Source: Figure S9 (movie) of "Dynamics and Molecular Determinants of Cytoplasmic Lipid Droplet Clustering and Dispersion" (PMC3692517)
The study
The authors use HEK293 cells stably expressing the lipid droplet-binding protein perilipin-1 (Plin1), or other perilipins, to ask what controls how droplets are arranged and moved in the cell, using drugs, siRNA, fixed-cell staining and live imaging.

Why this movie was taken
It looks closely at the first minutes after isoproterenol, a β-adrenergic agonist that activates adenylate cyclase (10 µg/ml in the paper's other experiments; not restated for this movie). One representative cell expressing GFP-tagged Plin1 is shown. The single greyscale channel is GFP-Plin1, which coats the surface of lipid droplets; nucleus, cell edge and microtubules are not labelled. Live cells were kept at 37°C and 5% CO2. The text calls this 4D imaging (z-series over time), but which of the two microscopes described was used is not stated. One panel, 1 image per second for 8 min, with a printed clock; most images seem to be stored twice in the file. A brief shift of the cell out of focus near the beginning marks isoproterenol addition. Scale bar 10 µm.

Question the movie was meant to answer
What, if anything, happens to the arrangement and movement of Plin1-coated lipid droplets in the first 8 min after isoproterenol, and when?

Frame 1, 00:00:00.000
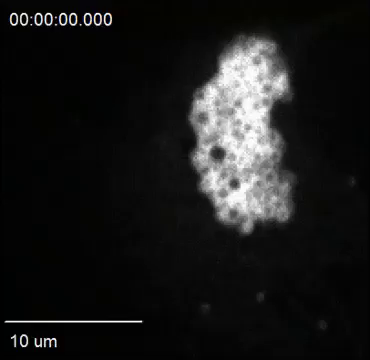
The lipid droplets of this HEK293 cell are held in one compact cluster, the expected resting state when Plin1 is their coat. Each droplet is a neutral-lipid core, mostly triacylglycerol and sterol ester, inside a phospholipid monolayer to which GFP-Plin1 binds. The small dark, round centres are therefore probably unlabelled cores, and the bright mesh between them is the coats of neighbouring droplets pressed together. The cluster is about 14 by 7 µm with a lobed edge made of individual droplets. Most cores are well under 1 µm; the largest dark one, about 1 µm, could be a big droplet or simply a gap in the packing. Only a few dim, isolated droplets lie elsewhere, so almost all the labelled pool is in the cluster. The deep notch in one side may be where the unlabelled nucleus or another organelle presses in.

In adipocytes, Plin1 restrains lipolysis by holding the lipase co-activator CGI-58. β-adrenergic signalling raises cAMP, and PKA then phosphorylates Plin1, releasing that brake; in fibroblasts expressing Plin1, phosphorylation at one C-terminal site also disperses clustered droplets over hours. The experiment asks whether isoproterenol begins to loosen this cluster, or mobilise its droplets along the cytoskeleton, within minutes. A single frame cannot yet show motion.

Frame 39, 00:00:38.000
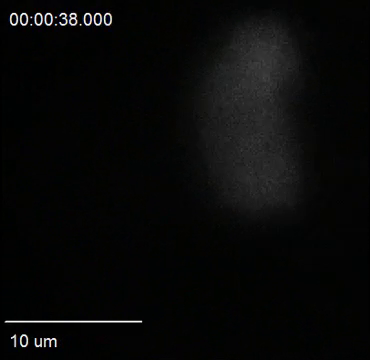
Before the drug, the droplet cluster holds together while the few free droplets already move singly. To 34 s its lobed outline and notch persist, and no droplet visibly breaks away, so Plin1-coated droplets stay packed at rest, probably through contacts between their coats or a shared tether. Of two free droplets beyond its lower end, one steps about 0.8 µm between 2 and 4 s and the other about 0.8 µm between 4 and 6 s, perhaps by brief motor-driven runs or diffusion. Beside that end, one droplet keeps station while another moves about 1.4 µm toward it from 8 to 24 s, without fusing. Around 16-22 s the whole field shifts about 0.8 µm, which is not droplet transport.

Patches of the cluster dim and some isolated droplets come and go as the focal plane drifts, so this is not Plin1 loss. One edge droplet shows a wide core inside a continuous GFP-Plin1 rim by 12 s, as expected if a sphere is cut nearer its middle. The notch faces a rounded area that lacks the faint cytoplasmic haze and has a thin curved border, probably the unlabelled nucleus.

By 38 s the cell is out of focus, probably marking isoproterenol addition. The blur is not dispersal; cAMP and PKA responses are not reported by this label.

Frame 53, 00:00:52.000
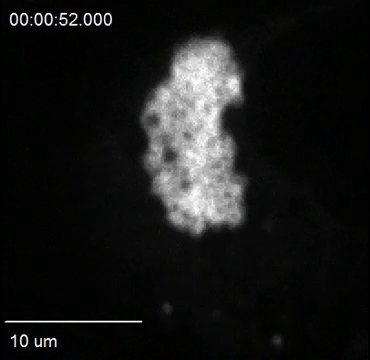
The droplet cluster comes through the disturbance intact. When the cell returns to focus at 50-52 s, the Plin1-coated droplets still form one mass of about 14 by 7 µm, with the same lobed edge and deep notch. The contacts or tether holding them together therefore survived the handling. The cell was lost from view from about 40 to 48 s, so brief movements then would have been missed, and the brightening afterwards is refocusing, not Plin1 recruitment. The cluster lies about 4 µm from its earlier place in the field, and the free droplets have shifted with it, so the cell or stage moved rather than the cluster within the cell.

HEK293 cells have endogenous β2-adrenergic receptors, and in other work agonist raises their cAMP within seconds to tens of seconds. If this was the addition, receptor, Gs and adenylate cyclase are probably already active, with PKA beginning to phosphorylate Plin1, but none of this is visible here. So early, the lack of loosening says little about the eventual response. Two clear small droplets and a fainter third lie beyond the lower end within about half a micrometre of where droplets sat, relative to the cluster, before the blur. They are probably the same droplets, not newly released ones.

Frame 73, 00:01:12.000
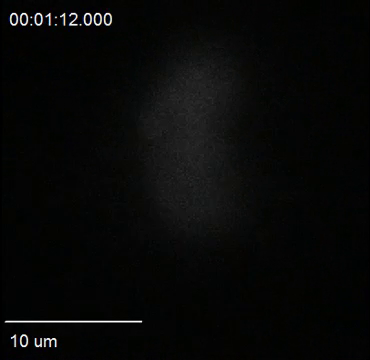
The droplet cluster is still holding together after repeated losses of focus. When it is sharp again at 62-64 s, its lobed edge, notch and the conspicuous dark core of about 1 µm have kept the arrangement seen at 52 s, so neighbouring droplets have not visibly slid apart or exchanged places. The fading of one end at 56 and 68 s is a change of focal plane, not Plin1 loss, and at 72 s the cell is again too blurred to judge.

Two isolated droplets on opposite sides of the cluster stay within a few tenths of a micrometre from 56 to 68 s, close to the places, relative to the cluster, where droplets lay at 6 s. This argues against a general burst of transport or release. Another small one moves about 0.7 µm between 62 and 64 s, perhaps a brief motor-driven step or just diffusion; steps of that size also occurred before the drug, so this one needs no drug response.

Blurs at 60 and 72 s are shorter and less complete than the loss of the cell at 40-48 s. That earlier one is therefore the likeliest moment of isoproterenol addition, but this is not certain, so elapsed drug time and any inferred PKA activity remain approximate.

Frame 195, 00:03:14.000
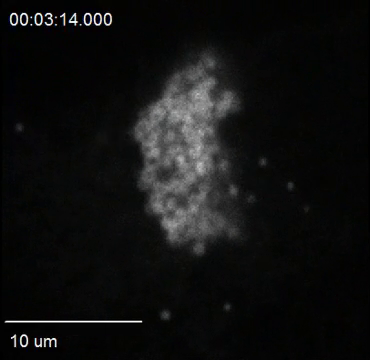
The droplet cluster is still one coherent mass. Its lobed edge, notch and dark core of about 1 µm persist from 92 s to 174 s, so most contacts or tethers between Plin1-coated droplets still hold. If the early loss of focus was isoproterenol addition, the drug has now acted for about 2 to 2.5 min, enough in other work for cAMP to rise and PKA to act; neither is reported here.

From about 176 s separate droplets begin to show beside the notched flank, where the surroundings had been almost empty, and by 194 s there are several. They may be the first to detach, perhaps as Plin1 phosphorylation weakens the contacts. But the large core has blurred as the focal plane shifted and none can be traced out of the cluster, so droplets already there could have come into view.

Below the cluster, one free droplet shuttles. It approaches the cluster by about 3 µm from 74 to 102 s, then retreats about 4 µm by 110 s, near 0.5 µm/s, and turns back about 1.5 µm by 114 s. Its neighbour stays within about half a micrometre. So fast a reversal suggests opposing microtubule motors more than diffusion.

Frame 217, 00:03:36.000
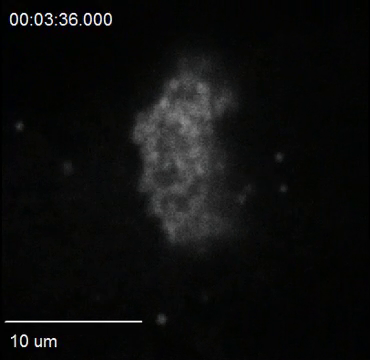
A few peripheral droplets are now moving individually while the cluster stays packed. Its notch and large dark core persist through 216 s, so contacts between most Plin1-coated droplets still hold; the fading of its ends and overall dimming fit a focal change and do not show Plin1 loss.

A faint droplet on the side opposite the notch travels about 1.7 µm between 198 and 206 s, ending farther from the cluster, then stays near that place to 216 s. A neighbour farther out barely moves, ruling out drift of the whole cell. Beside the notch, one droplet moves outward in two steps of about 0.8 µm separated by a near-pause, as another creeps about 0.5 µm inward. Such stop-and-go motion probably reflects intermittent microtubule motors, though diffusion could explain the smaller shifts. The mixed directions argue against uniform dispersal.

No droplet is clearly seen detaching, so the suggested Plin1-dependent release remains unproven, and motility this sparse cannot be attributed to isoproterenol.

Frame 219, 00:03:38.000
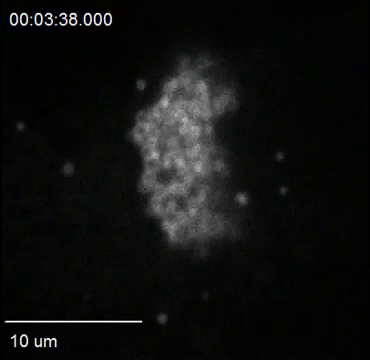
The cluster is still packed, with no visible loosening over these 2 s. As the focal plane returns, individual Plin1-coated rims and their dark cores become distinct again, and the core of about 1 µm reappears in the same place with the same neighbours. The contacts or tether between droplets therefore still hold, and the brighter signal is not new Plin1 recruitment; because it largely recovers, the dimming at 216 s was mainly focal, with little need to invoke bleaching.

A droplet now sits about 1.5 µm off the flank opposite the notch, where none was visible before. A motor could carry it that far in 2 s, but it appeared as the cluster sharpened, so it more likely came into the plane than detached. Similarly, the bright droplet beside the notch replaces two faint spots through refocusing or movement; fusion cannot be inferred. Five other isolated droplets shift by only about 0.1 µm, so most free droplets are paused, perhaps tethered.

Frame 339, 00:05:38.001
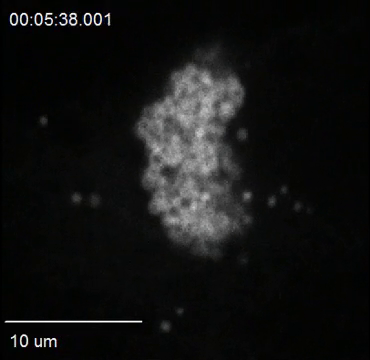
Single droplets now leave and move fast along the cluster's notched flank, while its lower interior holds: the large core keeps its neighbours throughout. One free droplet beyond the notch runs outward almost 6 µm from 218 to 226 s, wavers, then returns about 8 µm toward the flank from 238 to 246 s. At 0.7-1 µm/s, with a reversal, this almost certainly needs opposing microtubule motors.

The arm beside the notch gives the first good candidate for detachment. A droplet appears against its tip at 230 s, is about 1.7 µm away at 232 s and drifts on along the notch. Lower on the flank, a spot at 306 s becomes two touching droplets at 308 s; one then jumps about 2.4 µm outward by 312 s and joins the droplets trailing there. These are lateral separations followed at 2 s intervals, although droplets arriving from above or below cannot be excluded. The arm itself frays into a string by 278 s and is a rounded lobe by 318 s.

Below the cluster, a free droplet closes on its slower neighbour by about 1.2 µm between 258 and 278 s.

About 3-5 min after probable drug addition, PKA-driven weakening of droplet contacts could explain this, but nothing here reports PKA and spontaneous remodelling could too.

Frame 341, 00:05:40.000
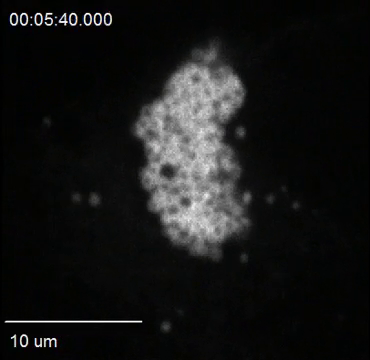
The cluster stays packed, and no droplet visibly leaves it over these 2 s. As the plane shifts, Plin1-coated rims sharpen across the mass, and the core of about 1 µm and the smaller one below it reappear among the same neighbours. Contacts or tethers in this part of the interior therefore still hold, and the brightening is not Plin1 recruitment.

The flank below the notch, dim at 338 s, is now a continuous lobed border of droplets, and the nearest free droplet lies almost against it. Some of the apparent openness of this flank was therefore droplets at other heights leaving focus, although that cannot explain droplets that visibly moved off it.

The trail of outer droplets persists but dims, and its members shift by only 0.1-0.2 µm, so they are paused, perhaps tethered or between motor-driven runs. One droplet far on the opposite side moves about 0.3 µm toward the cluster, a step small enough for diffusion. Nothing here marks an isoproterenol response.

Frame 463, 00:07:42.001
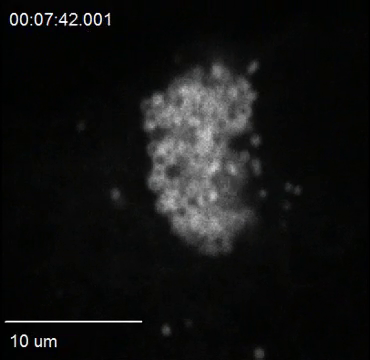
The cluster's upper half is now remodelling strongly while its lower half holds: the core of about 1 µm and the smaller one below it keep a spacing of about 2.5 µm to 462 s. Beside the notch, droplets change partners. A string hangs from the upper arm at 380 s, splits into two droplets by 384 s, and the farther one crosses the notch to join the lower lobe by 388 s while the other stays behind. At 424-428 s the droplet left in the notch joins the lower lobe, which forms a hook; by 444 s the hook breaks, leaving a droplet in the notch again. Contacts between Plin1-coated droplets thus probably break and re-form within seconds, although links above or below the plane are hidden. The upper end opens a cleft at about 402-422 s, and a dark gap shows inside its lobe at about 426-448 s.

On the opposite side, the outermost free droplet moves about 2.5 µm toward the cluster from 360 to 420 s, and another moves about 2.7 µm inward to its neighbour from 428 to 448 s, so transport is not simply outward.

PKA phosphorylation of Plin1 may be weakening contacts while motors pull at the edge, but without a vehicle control spontaneous remodelling remains possible. Wholesale dispersal has not occurred.

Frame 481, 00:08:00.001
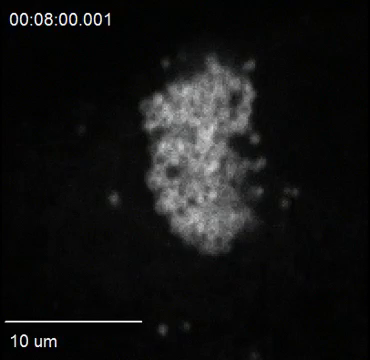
The upper lobe of the droplet cluster keeps rearranging from within. Next to the notch, a slit appears by 464 s between an outer row of Plin1-coated droplets and the main mass. By 472-480 s it has become a rounded gap up to about 1 µm across as its lower part fills again. A dark gap had already shown in this lobe at about 426-448 s and then faded, so openings here come and go. The large core and the smaller one below it keep their places, so droplets probably slid apart locally, although unlabelled material or droplets at other heights could fill the gap. The adjacent tip pushes out about 0.7 µm.

Beyond the notched flank, two droplets shift outward by roughly 0.4-0.8 µm by 468 s, then return by 476 s. Such a reversal fits opposing motors or tethered diffusion better than steady outward transport.

By 8 min, then, the cluster is remodelled but not dispersed. That fits early PKA-driven loosening of contacts, but one cell without a vehicle control cannot show isoproterenol caused it.

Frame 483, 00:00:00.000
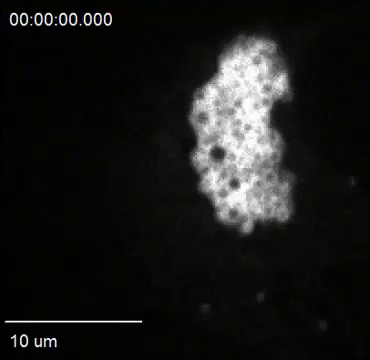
The clock returns to zero, so the movie has restarted: the cluster has not reassembled, and the two frames compare rest with 8 min. At rest, Plin1-coated droplets fill a lobed mass with a simple notch. By 8 min the notched flank is ragged and bordered by separate droplets, and the lobe beside it has an internal gap. The opposite flank has a jutting lobe above a cleft.

The lower interior holds: the large core and the smaller one below it stay about 2.5 µm apart, although both lie about 3.5 µm away in the field, mostly because the whole field moved early on. The cluster stays about 14-15 µm long but is broader, about 7.4 µm wide at rest and 8-9 µm at the end, so contacts probably yielded mainly in its upper half and at the edge.

Within 4 µm of the cluster there are at most two separate droplets before the drug and five to eight in the last 20 s. Bleaching cannot add droplets, and the notched flank was sharply focused at both times, so some increase is probably real, though a different focal plane keeps the number from measuring release. The change fits local, PKA-driven loosening, but without a vehicle control isoproterenol remains an unproven cause.

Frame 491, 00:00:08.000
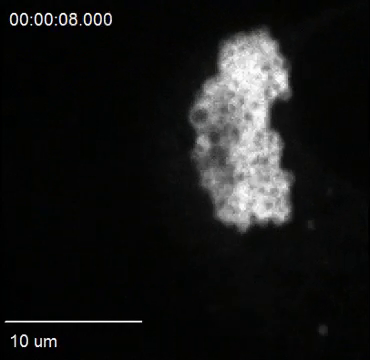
The replay returns to the pre-drug cell, where single droplets already move while the cluster stays packed. Of two free droplets beyond the cluster's lower end, one shifts about 0.8 µm sideways between 2 and 4 s. The other then shifts about 0.8 µm between 4 and 6 s, while the cluster's outline stays put, so this is not whole-cell drift. Intermittent motors or diffusion could produce such steps; neither droplet is clearly visible at 8 s, so longer runs cannot be followed. Steps of this size therefore belong to the resting cell and need no isoproterenol response.

The large core and the smaller one below it keep their places until 6 s. By 8 s both are faint, as a droplet on the flank opposite the notch shows a wide core inside a complete Plin1-coated rim. This focal shift also changes the cluster's ends, so some later edge remodelling may be focal too.

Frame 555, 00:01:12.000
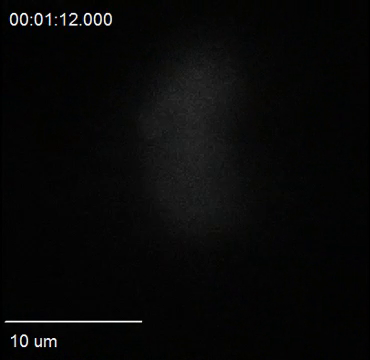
The cluster behaves as one cohesive body before the drug, while single free droplets move independently. From 16 to 22 s it shifts about 0.8 µm as a whole, keeping its notch, lobes and the flank droplet with the wide Plin1-rimmed core, and free droplets shift with it, so the cell or stage moved. Over 8 to 24 s, two free droplets beside its lower end close from about 3 to 1.3 µm apart without fusing. One of them keeps its place relative to the cluster while the other makes the approach, by diffusion or brief motor-driven steps. Approach between free droplets is therefore part of the resting behaviour and needs no isoproterenol.

By 62 s the cluster lies about 4.4 µm away in the field, yet remains coherent and notched. Nearly all of that displacement happened while the cell was out of focus, and the free droplets keep their positions relative to the cluster, so it reflects handling rather than transport of the cluster. The flank droplet's ring is gone and one end is faint, as expected from a changed focal plane. The blur at 72 s says nothing about dispersal.

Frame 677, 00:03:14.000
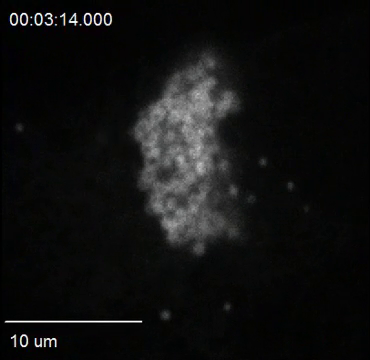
The Plin1-coated droplets hold together as one mass from 92 to 174 s, with the notch, large core and smaller core below it in a nearly fixed arrangement. If the drug went on at one of the early blurs, roughly two minutes of likely cAMP and PKA signalling, unreported here, have not visibly broken most contacts.

The free droplet below the cluster reverses repeatedly. It nears the cluster until about 102 s, retreats about 4 µm in 8 s, then swings back and forth by 1-2 µm until about 140 s and afterwards mostly hovers in one region, while its neighbour stays within about half a micrometre. The fastest legs suit kinesin and dynein acting in turn; the later small shifts could be diffusion. There is no sustained outward run.

On the notched flank a droplet appears in the notch at 176 s, where nothing was visible 2 s earlier, and then moves about 1.3 µm along the flank by 182 s. By 194 s the two droplets nearest this flank lie where it was a blurred haze, so they probably came into focus. At least two more occupy space that was dark at 174 s; they could have travelled there or entered the plane, and none can be traced out of the cluster.

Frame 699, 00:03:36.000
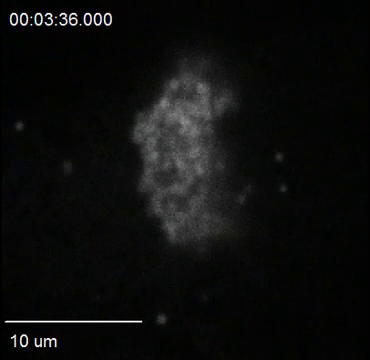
While the cluster holds together, one droplet on the side opposite the notch makes a short directed run. It advances about 1.7 µm between 198 and 206 s, always away from the cluster, then barely moves through 216 s. A faint spot at 194-196 s may place its start somewhat closer in. Such a run-and-stop at about 0.2 µm/s fits a microtubule motor, probably kinesin if plus ends point outward, better than diffusion. Its farther neighbour stays put, and on the notched flank one droplet steps outward while another creeps inward, so there is no collective outward flow. The droplets nearest that flank cannot be followed reliably.

By 212-216 s a dark space bordered by Plin1-coated droplets appears in the upper lobe just as the tip beyond it fades, so a focal shift probably exposed it. Focus alone can reveal such spaces, so a gap in this lobe is by itself weak evidence for droplets sliding apart.

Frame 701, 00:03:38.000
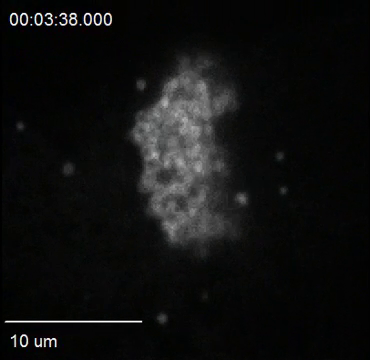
The droplet cluster stays packed over these 2 s, and the free droplets are mostly parked. The droplet that had just run 1.7 µm on the side opposite the notch now shifts only about 0.1-0.2 µm, and most other isolated droplets move no more than about 0.15 µm. Its run has therefore paused, perhaps because its motor detached or the droplet became tethered.

Inside the cluster, Plin1-coated rims sharpen around the large core and the smaller ones below it, whose positions hold, so this is refocusing rather than Plin1 recruitment. The dark space in the upper lobe becomes shallower as the faint tip beyond it returns, supporting a focal contribution.

Beside the notch, the bright droplet sits almost exactly on one of the two earlier faint spots, so that droplet probably just came into focus; where the other went is unknown. The droplet newly visible off the upper flank has no traceable path from the cluster, so detachment is not shown.

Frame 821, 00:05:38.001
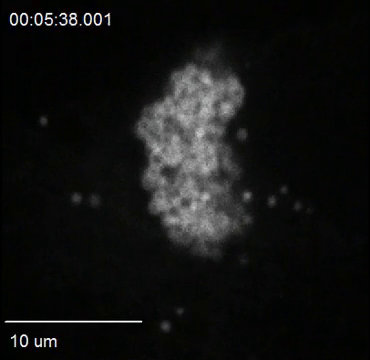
Contacts at the cluster's notched edge are made and broken over seconds, and single droplets travel along both flanks. The arm beside the notch has a bright tip at 258 s and lets down strings of droplets at 268-284 s. Two free droplets lie just below at 278 s; by 280-282 s that place is empty and the string reaches lower, ending in a bright bulb, so they probably joined it. By 286 s the bulb is separate again, and the arm is a compact lobe by 298-318 s. The large core keeps its neighbours meanwhile, so the lower interior holds.

On the opposite side, the droplet seen off the upper flank at 218 s passes down along the cluster, fades out of focus, and a droplet that is probably the same meets the parked one there by 242 s, some 9 µm from its start. The two then sit side by side or part without fusing. A droplet farther out drifts about 1 µm inward after 298 s.

Below the notch, the droplet that left the flank at 308-312 s comes back about 2 µm by 336 s, far more slowly than it left. Motors could explain the fast legs and diffusion the slow one. This is reversible remodelling rather than steady dispersal, and isoproterenol's role remains unproven.

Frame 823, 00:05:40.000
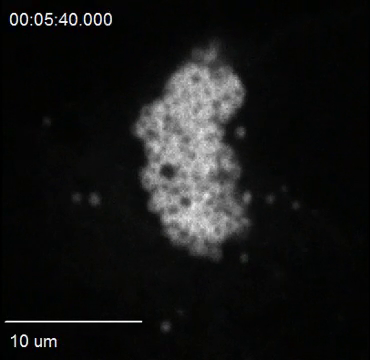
The droplet cluster stays packed over these 2 s, and nothing visibly leaves it. As the focal plane moves, the whole notched flank reappears as a continuous border of Plin1-coated droplets, and the faint tip at the upper end resolves into a few droplets close to the main mass. The brightening is therefore refocusing, not Plin1 recruitment. The large core returns as a sharp, round hole about 1 µm across, which favours one big droplet cut near its middle over an irregular packing gap.

The free droplets are mostly parked, shifting 0.2 µm or less; the one farthest out on the side opposite the notch moves about 0.3 µm toward the cluster, small enough for diffusion. The nearby pair on that side exchange brightness without moving, so they probably lie at different heights, and their earlier approaches without fusion need not have been contacts. Nothing here marks an isoproterenol response.

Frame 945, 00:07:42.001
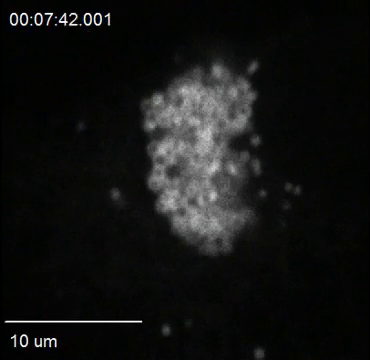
The cluster is now opening on the flank opposite the notch as well. A dim patch of packing there at 360-382 s becomes a dark band by 442 s and a cleft open to the edge by 462 s, below a jutting lobe. Because this builds over more than a minute while the large core and the smaller one keep their 2.5 µm spacing, Plin1-coated droplets are probably separating locally, although the large core also blurs, so focus contributes. Droplets in the upper half no longer keep their pattern even over 20 s, whereas those around the two cores mostly do, a difference that focus alone does not readily explain. Not every opening lasts: the cleft at the upper end, open at 402 s, has closed by 442 s.

Free droplets on the same side move inward. The outermost advances about 2.5 µm from 360 to 422 s, backs up slightly, then resumes. The inner member of the pair approaches by about 1.2 µm by 422 s, and its partner then covers about 2.7 µm by 448 s to reach it. The droplet below the cluster barely moves, excluding whole-cell drift. Dynein could explain this, especially the faster approach, but diffusion remains possible. PKA-driven loosening remains plausible but untested.

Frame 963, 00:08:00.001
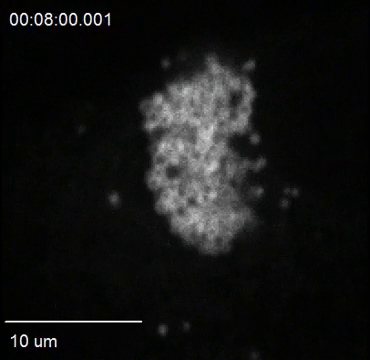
The cluster ends the movie still cohesive, but its upper lobe is rearranging. By 466-468 s a curved slit separates an outer row of Plin1-coated droplets from the main mass. By 474-480 s the slit's lower part has filled and its upper part has become a rounded gap. The large core stays dark and in place, so local sliding is likely, though texture changes along the notched flank show that focus contributes.

Beside the notch, the two separate droplets at 462 s become a short chain joined to the mass in this plane, so separation there is not progressive. Beyond it, the outer of two neighbours moves out about 0.7 µm and returns by 480 s, as expected from tethering, diffusion or opposing motors. Inward travel on the opposite side has stalled. A droplet brightening above the cluster was probably already faintly present, so its release is not shown.

Early PKA-driven loosening remains possible, but wholesale dispersal has not occurred by 8 min.

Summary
GFP-Plin1 coats each droplet's phospholipid monolayer around an unlabelled neutral-lipid core. At rest, contacts or tethers pack most coated droplets into one cluster of about 14 by 7 µm, its notch facing what is probably the nucleus, while a few free droplets already step about 0.8 µm in 2 s. Isoproterenol probably went on during the deepest loss of focus (about 38-50 s). In other work it raises cAMP and activates PKA; in adipocytes, directly raising cAMP phosphorylates Plin1 within about 2 min, whereas droplet dispersal takes hours (PMC3566132). None of this is reported here.

To 174 s the cluster stayed coherent. Separate droplets showed beside its notched flank from about 176 s. One droplet ran almost 6 µm outward (218-226 s) and returned 8 µm (238-246 s), at 0.7-1 µm/s. A droplet parted from the arm beside the notch at 230-232 s, and another from the flank at 308-312 s. Droplets rejoined and left the arm at 280-286 s and crossed the notch at 384-388 s. Openings came and went in the upper half from about 400 s, and a cleft grew on the opposite flank by 462 s. At 480 s the lower interior held and the cluster had not dispersed.

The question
The movie answers this partly. There is no wholesale dispersal by 8 min: the large core and its smaller neighbour stay about 2.5 µm apart. But local change is clear. Separate droplets within 4 µm of the cluster number 0-2 until 174 s, mostly 3-5 by 200-260 s and mostly 5-9 after 286 s, so the change begins about 2-3 min after the probable addition. Focus contributes, yet the notched flank was sharp both before the drug, with almost no droplets beside it, and after 340 s, with many. The typical step of a free droplet stays at 0.1-0.16 µm per 2 s throughout, so contacts loosening, rather than a general rise in motility, is the simpler reading. One cell, uncertain addition time, only about 36 s of baseline and no vehicle control leave isoproterenol's role unproven.

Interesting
1. The lower interior keeps its arrangement while the upper half rearranges. Lower droplets may be jammed or more strongly tethered. I am fairly confident of the difference, but not of the cause. Photoactivating Plin1 on a few droplets in each half and tracking them in full z-stacks would test this.

2. Droplets leave the edge and rejoin it within seconds, and clefts close again. Contacts may break and re-form rather than fail progressively. My confidence is moderate, because links outside the plane are hidden. Rapid 3D imaging of wild-type and phosphosite-mutant Plin1, with vehicle and drug, would test it.

3. Free droplets travel both ways, the fastest out and back at up to about 1 µm/s, others about 2.5 µm inward over a minute. Kinesin and dynein probably drive the fast runs, with high confidence that motors are involved, and low confidence for the slow approaches. Labelled microtubules, nocodazole and motor inhibition would test it.

